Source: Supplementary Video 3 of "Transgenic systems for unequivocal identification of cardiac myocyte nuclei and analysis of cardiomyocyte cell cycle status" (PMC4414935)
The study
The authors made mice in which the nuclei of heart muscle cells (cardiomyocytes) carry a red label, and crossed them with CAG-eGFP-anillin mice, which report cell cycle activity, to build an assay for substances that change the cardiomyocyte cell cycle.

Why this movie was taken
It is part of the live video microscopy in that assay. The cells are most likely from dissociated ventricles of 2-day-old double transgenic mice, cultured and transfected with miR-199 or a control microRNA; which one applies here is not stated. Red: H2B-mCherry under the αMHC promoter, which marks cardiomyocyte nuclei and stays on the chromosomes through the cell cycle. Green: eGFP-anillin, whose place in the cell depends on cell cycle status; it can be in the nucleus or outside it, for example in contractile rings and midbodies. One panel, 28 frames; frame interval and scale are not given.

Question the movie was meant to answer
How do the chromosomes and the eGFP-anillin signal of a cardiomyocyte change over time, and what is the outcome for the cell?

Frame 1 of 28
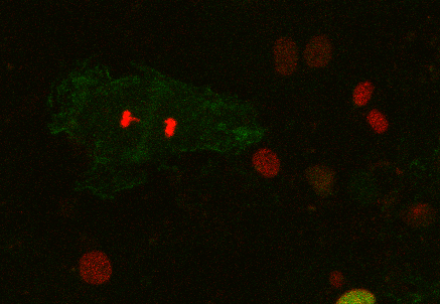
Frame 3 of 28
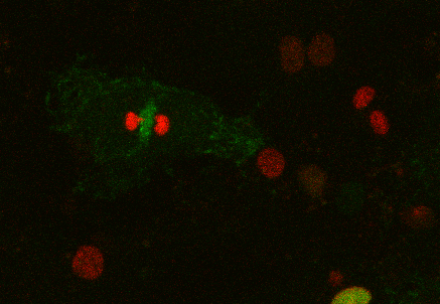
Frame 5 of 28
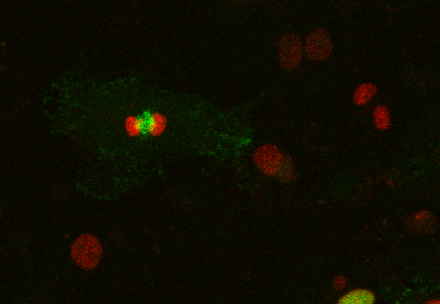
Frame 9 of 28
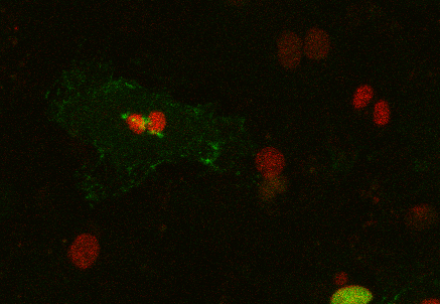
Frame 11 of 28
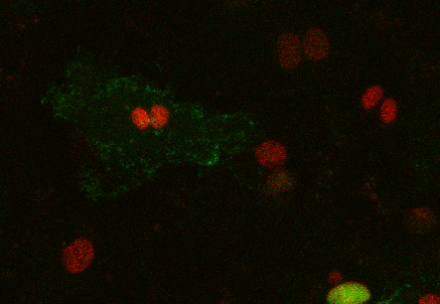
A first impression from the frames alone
Sister chromatin recoils onto the ring before the ring breaks. Seen: the chromatin masses start moving back together at frame 2, while the ring is still forming, and have roughly halved their spacing by about frame 6. The ring fragments only at frames 7-9. Known: a Ran-GTP gradient around chromatin can weaken cortical contractility and affects anillin through importins. Inference: the recoil could come before the failure and help cause it, by bringing chromatin signals, or simply bulky nuclei, up against the ring. It could equally be a consequence of the cortex pulling inward or of spindle collapse.

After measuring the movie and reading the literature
Sister nuclei rejoin as the division band shrinks
In one heart muscle cell that ends with two nuclei, the separated chromosome sets slide back together while the division band shrinks to the cell centre without clearly pinching the cell, so the return comes before the band breaks up but cannot be shown to cause the failure.

What cannot be shown comes first. Whether returning chromatin helps break the ring needs perturbation and a microtubule or Ran label, none of which this movie has. The evidence is one cell, with one other binucleating cell and one dividing cell for comparison.

The observation itself is confirmed. Both chromatin masses move inward; their spacing falls from 44 px in frame 1 to 23 px in frame 6 and 18 px by frame 10. Drift, saturation and nuclear swelling do not explain this. The anillin clump breaks up only at frames 7-9.

The suggested meaning does not follow. Fragmentation is a late event. At fixed thresholds the band already shrinks from 83 to 52, 44, 33 and 27 px over frames 2-6; its outer arms start to fade by frame 3 and are nearly gone by frame 5. Much of the chromatin approach falls in this same window. A width measure that finds the furrow of the dividing cell (53 to 17-18 px) finds no comparable one here (87 to 75-91 px) at the middle threshold, although the strictest threshold shows a transient dip from 76 to 53 px. Cytokinesis therefore looks abnormal while the chromatin is still returning. In favour of an early spindle fault, a quarter of the approach is already done between frames 1 and 2. Against simple weakening of the ring by chromatin, anillin brightens until frame 5, though compaction may produce that.

The early recoil is absent in the other two cells. The dividing cell moves its masses apart overall, 39 to 77 px. The binucleating cell of movie 4 separates to 51-57 px as its furrow closes and drifts back to about 46 px late. So early recoil occurs in 1 of 2 binucleating cells and 0 of 1 dividing cell: it is not necessary for binucleation, and nothing can be said about how common it is.

For this cell, the best reading is a single failed cytokinesis in which a poorly anchored band collapses inward and the masses return with it. Anchorage, spindle shortening and drag are inferences. A chromatin arm toward the midzone could contribute.

The source paper names the movie as binucleation only, and Fig. 8 plots no time course. Failed rings with midzone faults, abrogated constriction and joint loss of spindle elongation and cytokinesis are known. What remains is the measured order in one cell. Two cardiomyocyte papers recalled from memory were not reachable and may hold it. Many cells imaged in z with microtubule and membrane labels would decide.

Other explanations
1) Chromatin signals or nuclear bulk help break the ring (first reader). For: approach precedes fragmentation; nuclei abut the clump at frames 4-6. Against: anillin rises until frame 5 as chromatin nears (compaction could also do this); band withdrawal has begun by frame 3; 1 of 2 binucleating cells lacks the early recoil, so it is not necessary. Needed tests (Ran sensor, holding nuclei apart) cannot be run. About 0.1.
2) Primary spindle or midzone collapse, with band failure downstream. For: approach is under way by frame 2. Against: the band still assembles and concentrates between the masses; no tubulin label. About 0.25.
3) Chromatin arm or bridge tethers the masses. For: arm in frames 1-5. Against: no continuous bridge seen. About 0.07.
4) Drift, tilt or swelling only. Against: opposed centroid motion and tracked neighbours. Tilt cannot be fully excluded without z. About 0.03.

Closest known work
Nearest opened: PMC4414935 (source; large passages): the same cell, already called binucleation. New: only the measured order of approach, band shortening and fragmentation in that cell.
PMC4300151 (opened, passages): fly accessory gland binucleation; poor central spindle, ring begins in anaphase and is lost in telophase. Same kind of failure; no chromatin recoil in the passages read.
PMC4910772 (opened, most of text): live binucleation with constriction abrogated by a fibre; nuclear approach not measured.
PMC5412395 (opened, passages): review of v-Src furrow regression with midzone protein loss; no spacing.
PMC1853238 (opened, passages): Plk1 inhibition blocks spindle elongation and cytokinesis together; lack of elongation, not recoil.
PMC4557309 (opened, passages): worm central spindle rupture under outward pull; opposite motion.
PMC9683116 (opened, passages): Ran/importin control of cortical anillin; supports only the premise of rival 1.
PMC11727271 (opened, passages): same reporters, scores midbodies and nucleation; no recoil found.
PMC8880351 (opened, passages): human stem-cell cardiomyocytes giving binuclear progeny; no spacing found.
Not found or opened, recalled only: Hesse et al. 2018 (daughter-nucleus distance and midbody position) and Leone et al. 2018 (defective ring anchorage); either may already contain this.

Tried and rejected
Drift, saturation and swelling as sole causes: rejected. First band-span measure: threshold tied to the peak, could exaggerate shortening; repeated at fixed levels, shortening stands but is less steep. First outline-width measure: noisy and without a positive control; repeated with one. The control works at all three thresholds in movie 2; in movie 4 it finds the furrow at the middle threshold (81 to 23 px, frames 1-5) and strict threshold in part, but misses it at the loosest (101 to 86 px), so loose-threshold nulls are weak. Spacing after frame 14 not used (nuclei not separable). First tracker on movies 2 and 4 was unstable and replaced.

